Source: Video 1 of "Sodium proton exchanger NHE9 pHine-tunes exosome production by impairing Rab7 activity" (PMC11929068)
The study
The authors change the level of NHE9, an endosomal membrane protein that exchanges luminal protons for sodium or potassium, in cultured cells, and test how endosomal pH affects exosome production and the trafficking of multivesicular endosomes (MVEs).

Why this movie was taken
It is the control of a pair; the companion movie shows cells overexpressing NHE9 (NHE9+). Live control HEK293T cells, transfected with CD63-pHluorin and plated on poly-L-lysine-coated dishes, are filmed by total internal reflection fluorescence (TIRF) microscopy, which detects fluorescence close to the coverslip. The reporter is a pH-sensitive fluorescent protein on the tetraspanin CD63: it is quenched in an acidic MVE lumen and fluoresces at neutral pH, as when an MVE opens to the outside at the plasma membrane. Single greyscale panel; brighter means more reporter signal. No clock or scale bar is visible in the frames supplied, and frame interval and scale are not stated. The file has 675 frames.

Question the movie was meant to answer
In control cells, does CD63-pHluorin signal change locally over time in a way that would indicate MVE fusion with the plasma membrane, and if so where, how often and how brightly?

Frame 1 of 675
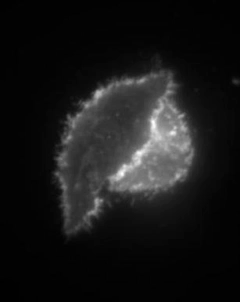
Two touching HEK293T cells, one large and dim and one smaller and brighter (possibly more than one cell), carry CD63-pHluorin on their surface, the baseline against which any exosome release must be detected. CD63 cycles between the plasma membrane and late endosomes, where it is enriched on the intraluminal vesicles of MVEs. Proton pumping keeps the MVE lumen acidic, so reporter facing it is quenched. An MVE either delivers its cargo to lysosomes or fuses with the plasma membrane, releasing its vesicles as exosomes. Fusion neutralises the lumen, so the reporter should light up abruptly at one spot, then fade as CD63 spreads into the membrane or vesicles leave. NHE9 lets protons leak out of endosomes; these control cells show how often this happens without added NHE9.

At this moment, reporter at neutral pH lines the basal membrane, the fringe of fine protrusions and the cell contact, where two apposed or folded membranes probably add their signal. The brightness difference between the cells probably reflects expression or closeness to the coverslip. The smaller cell also holds a few bright puncta, the strongest in its upper lobe. These could be recently fused MVEs, weakly acidic endosomes or clustered surface CD63; a single frame cannot separate them, and no fusion can be claimed yet.

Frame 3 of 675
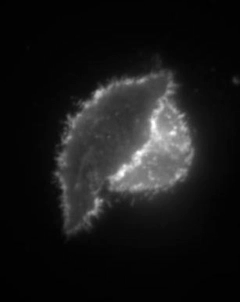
Neither cell visibly released an MVE over this very short step. No new spot of CD63-pHluorin lights up on the basal membrane, and the surface pool along the cell contact and the fringe of protrusions keeps its pattern.

The bright pair of puncta in the smaller cell's upper lobe holds its place and brightness, so the reporter there is neither spreading into the surrounding membrane nor being re-quenched at a rate we can see. That slightly favours a stable structure, such as clustered surface CD63 or a tethered endosome with a weakly acidic lumen. A fused MVE that keeps its vesicles at the opening, or fades slowly, would look the same over so brief an interval. The faint specks under the larger cell vary only slightly, which could be small vesicles shifting in depth or simply noise, and cannot be counted as fusion.

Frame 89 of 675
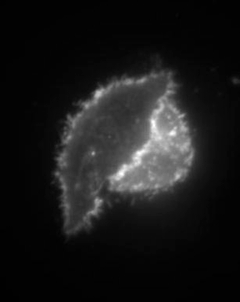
The larger cell has very probably fused an MVE with its basal plasma membrane, the first strong candidate for exosome release here. At frame 33 CD63-pHluorin lights up within one distinct step at a previously dark spot beneath the cell body, to at least 3.7 times the surrounding membrane (the display clips). An acidic lumen opening to the medium would unquench the reporter this abruptly, and the spot does not travel; a faint speck that glides under the cell at frames 27 to 35 shows what a moving vesicle looks like instead.

The spot halves only by about frame 79, its flanks dimming faster than its centre, and leaves a fixed, compact remnant at frame 89. CD63 from the MVE's outer membrane probably spreads away while exosomes stay at the site.

A second, weaker fusion is likely at frame 65, between the cell's middle and the contact. It peaks about half as bright again as its surroundings and halves within four frames. Its light widens as the centre falls, so CD63 is probably diffusing into the plasma membrane. A still fainter flash occurs at mid-body in the same step.

The smaller cell's puncta persist without such a decay, which favours stable structures there.

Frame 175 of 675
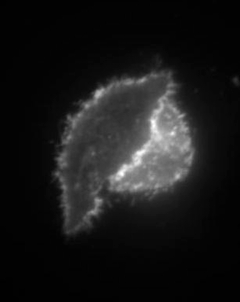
The larger cell keeps losing reporter at its first fusion site, smoothly and in place: by frame 175 the remnant has fallen to about 40% of its frame-89 contrast, but it is not gone. Nearby surface CD63-pHluorin drops only a few percent, so bleaching cannot explain the loss. Exosomes held beneath the cell may be slipping away a few at a time, or the cell may be retrieving CD63 by endocytosis and re-acidifying it.

Two faint flashes appear under the same cell, one toward the outer flank at frame 143 and one near the old site at frame 171. Each starts in one step and widens as its centre fades, so small CD63-bearing vesicles may have fused, although the signal is too weak to tell whether exosomes came out. A separate speck behaves differently: it moves near the first site from frame 103, brightens as it halts around 119 and is gone by 131, which suits an endosome visiting the membrane.

The smaller cell's main punctum in the upper lobe fluctuates and is dimmer by frame 175, without an abrupt onset. One spot beneath that cell lasts only frames 113 to 115 and leaves no halo, too brief to call fusion. The contact and fringe keep their outline.

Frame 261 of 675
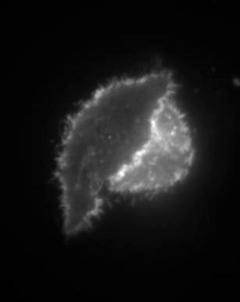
The larger cell shows one faint fusion candidate in this interval and otherwise changes its CD63-pHluorin spots slowly. At frame 247 a spot toward its outer flank lights up in one step, then fades and widens over the next 15 or so frames. That is what a small vesicle's CD63 would do on entering the plasma membrane, but it is far dimmer than the first burst and I hold it loosely.

A fixed spot beneath the cell's middle nearly doubles in contrast by frame 261, and a speck between the first fusion site and the contact slowly emerges. Both rise over tens of frames, so each is more likely an endosome settling against the membrane, or a lumen losing acidity, than an MVE opening. The first site still holds a trace of its remnant.

In the smaller cell's upper lobe, the puncta hold their positions. Their quick flickering follows a regular sharpening and softening of all fine detail, so focus explains it. The lower punctum's slower dimming outlasts several of those cycles and is probably real, through slight withdrawal or a more acidic lumen. The contact and fringe keep their CD63-pHluorin, so the surface pool appears near steady state.

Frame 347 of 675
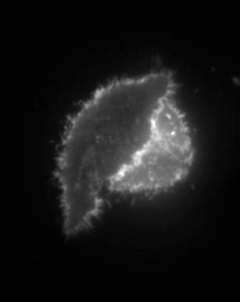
The larger cell moves and parks small CD63-pHluorin vesicles at its basal membrane, without a fusion-like flash. One vesicle leaves the contact region at about frame 309, travels a short way under the cell, stops at 321, stays there at constant brightness until 345 and is nearly gone by 349. Arrival by movement followed by a long still period suits an endosome with a weakly acidic lumen docking and then leaving; CD63 compartments in islet cells also dock, undock and briefly visit the membrane (PMC11605659).

The speck between the first fusion site and the contact brightens gradually to about frame 309, then drops to a trace by 319, probably withdrawn or re-acidified. The fixed spot under the cell's middle fades by about half, while a neighbour appears at 319 to 325 and rises over some 15 frames, too slowly for sudden unquenching.

In the smaller cell's upper lobe, both main puncta brighten through successive focus cycles, so the rise is not focus alone, and the upper one looks elongated at frame 347. A lumen becoming less acidic, an approach to the membrane or two adjacent structures could explain this; without an abrupt onset and decay, fusion is not established. The contact and fringe hold steady.

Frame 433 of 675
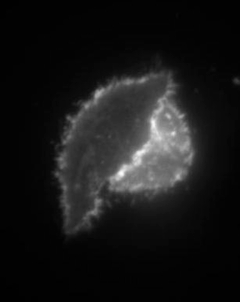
The larger cell probably fuses another small CD63-bearing vesicle at frame 389, close to the upper part of the contact. CD63-pHluorin lights up there in one step, to about one and a half times the surrounding membrane, beside a steady spot that does not change. Over the next eight frames the centre halves while the light spreads outward, so the total around the site barely falls. Reporter leaving the spot sideways into the plasma membrane would do this; re-acidification or withdrawal would dim the whole spot instead. No remnant is left, so nothing here shows exosomes retained at the site.

The small speck between the first fusion site and the contact becomes distinct again by about frame 390, where one had dimmed earlier, and is still there at 433. Its slow return suggests an endosome revisiting or staying at a preferred site.

In the smaller cell's upper lobe, both puncta stay in place. The upper one looks rounder when fine detail softens and elongated again when it sharpens, so a fixed elongated structure seen through changing focus is likelier than a tubulating endosome. The lower one is weaker by frame 433, perhaps from focus, slight withdrawal or re-acidification. The contact and fringe retain their surface CD63.

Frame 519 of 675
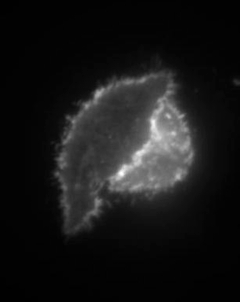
The larger cell probably fuses another vesicle with its basal membrane, beneath the upper part of the cell body and away from the earlier sites. A trace of signal already marks the place, as if a weakly acidic vesicle were docked; between frames 487 and 489 it jumps in one step to about 1.8 times the surrounding membrane. The centre halves within eight frames and is nearly dark by 519, while a diffuse glow widens around it and the total falls much more slowly. CD63 diffusing into the plasma membrane explains that halo better than a vesicle that merely visits the TIRF field or re-acidifies. The spot is dimmer than the burst at frame 33 and leaves no compact remnant, perhaps because it held few intraluminal vesicles or lost them quickly. A much fainter flash at mid-body, at frame 505, also fades in place.

These flashes recur at different sites under the same cell, so fusion looks sporadic, not confined to one hotspot.

Elsewhere, a speck beside the larger cell's middle is lost at about frame 455, and the one between the first fusion site and the contact changes little, both without a flash. The smaller cell's lower punctum dims in place, while its upper one persists.

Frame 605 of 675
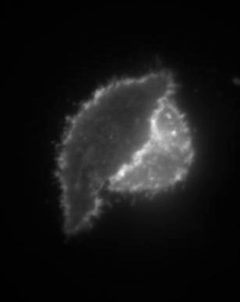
The larger cell very probably fuses another CD63-bearing vesicle at frame 569, between the first fusion site and the outer fringe. Its CD63-pHluorin appears in one step at a dark spot, to about 2.4 times the surrounding membrane, which makes it the brightest flash since the one at frame 33. It stays in place, halves in about ten frames while its light widens, and is still faintly visible at 605. The halo again suggests CD63 spreading into the plasma membrane; the longer tail may be exosomes or CD63 lingering at the site.

Farther along the same flank, a second structure does the opposite. A speck seen from about frame 565 glides steadily under the cell through 605, brightening and fading as it goes. That is a mobile vesicle, probably weakly acidic, carried along the membrane in and out of the TIRF depth, not a fusion.

In the smaller cell, the lower punctum of the upper lobe reverses its earlier dimming and becomes compact and bright by frame 605, mostly after 562. The upper punctum does not brighten with it and other fine detail softens, so focus alone is an unlikely cause. An endosome probably moved closer to the membrane or its lumen became less acidic; the gradual rise does not establish fusion. The contact and fringe hold steady.

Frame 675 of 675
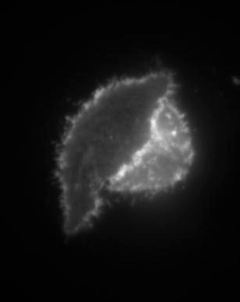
Neither cell shows a convincing new fusion as the movie ends. The larger cell's frame-569 site fades to a faint trace without moving, and the vesicle gliding along the same flank leaves view by about frame 620. In the smaller cell's upper lobe, the lower punctum stays compact and bright in place, so its earlier rise is not followed by the decay expected as fused cargo disperses. That favours an endosome held near the membrane with a less acidic lumen, or a persistent CD63 cluster, although exosomes retained after a small fusion could also last this long. The upper punctum dims slightly. The contact and fringe retain their surface CD63-pHluorin.

Overall, the larger cell gives five clear fusion candidates, at frames 33, 65, 389, 489 and 569, all at different sites beneath its body, plus a few fainter ones; the smaller cell gives none. The first is by far the brightest and slowest to fade, as expected if an MVE left exosomes at its opening. The other four fade within tens of frames, and their light spreads, as expected when CD63 in a vesicle's outer membrane merges with the cell surface. Fusion looks sporadic, but without a frame interval no rate per minute can be given.

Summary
HEK293T cells cycle CD63 between the plasma membrane and acidic MVEs, so CD63-pHluorin is bright at the surface and quenched inside until a vesicle fuses or its lumen loses acidity. Throughout, two touching cells (the smaller possibly more than one) keep a nearly steady reporter pool on the basal membrane, fringe and contact. The larger cell shows five clear fusion-like flashes, at frames 33, 65, 389, 489 and 569, each at a different site, each switching on in one distinct step and fading in place. The first is the brightest, takes about 46 frames to halve, and leaves a compact remnant still traceable past frame 261. The other four halve in 4 to 10 frames while their light widens, as if CD63 were diffusing into the plasma membrane. Fainter flashes (a second one at 65, then 143, 171, 247 and 505) may be smaller fusions. Other specks glide, park and leave, probably weakly acidic vesicles visiting the membrane. The smaller cell's upper-lobe puncta persist and fluctuate without a fusion-like decay.

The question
Partly answered. CD63-pHluorin changes locally in the way expected of fusion: five clear times and about five fainter ones, all beneath the larger cell's body, away from the fringe. At onset the clear flashes reach at least 3.7 (frame 33, clipped by the display), 1.5 (65), 1.6 (389), 1.8 (489) and 2.4 (569) times the local membrane brightness. The smaller cell shows none; a flash as strong as that at frame 389 would have stood out over most of its brighter base. Not every flash need be exosome release: in other cells CD63-pHluorin flashes last far longer than those of VAMP2, a vesicle membrane protein (PMC5839777), so the four short, spreading ones could be vesicles with few intraluminal vesicles. No rate per minute is possible without a frame interval. By the same criterion the companion NHE9+ movie shows more than twice as many flashes under a single cell, but one field of each, with different brightness, cannot establish what NHE9 does.

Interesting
First, the larger cell seems to show two kinds of fusion: one burst that keeps a fixed remnant, and smaller flashes that spread and vanish. The first may leave exosomes at its opening, the others mainly add outer-membrane CD63 to the surface. Confidence is high for the difference, moderate for its cause. Reporters on the two faces of CD63, which separate exposed intraluminal vesicles from other fusions (PMC5839777), would test it.

Second, the smaller cell's lower upper-lobe punctum dims and recovers while its neighbour does not follow. Quick flicker in both puncta follows a regular focus cycle of about 48 frames, but these slower changes do not. Individual endosomes may differ in luminal pH or distance from the membrane. Confidence is moderate that the change is real, low for its cause. A pH-insensitive tag on CD63 with ammonium chloride and V-ATPase inhibition would separate pH from depth.

Third, vesicles that stay fluorescent while moving pass under the larger cell, one parking near the contact from frame 321 to 345, and one gliding along the outer flank from 565 to about 620. Visible reporter before any fusion suggests that some of these control endosomes are not fully acidic, though CD63 on freshly internalised membrane would look the same. Confidence is high for the movement, low for the pH. A ratiometric CD63 reporter would test it.

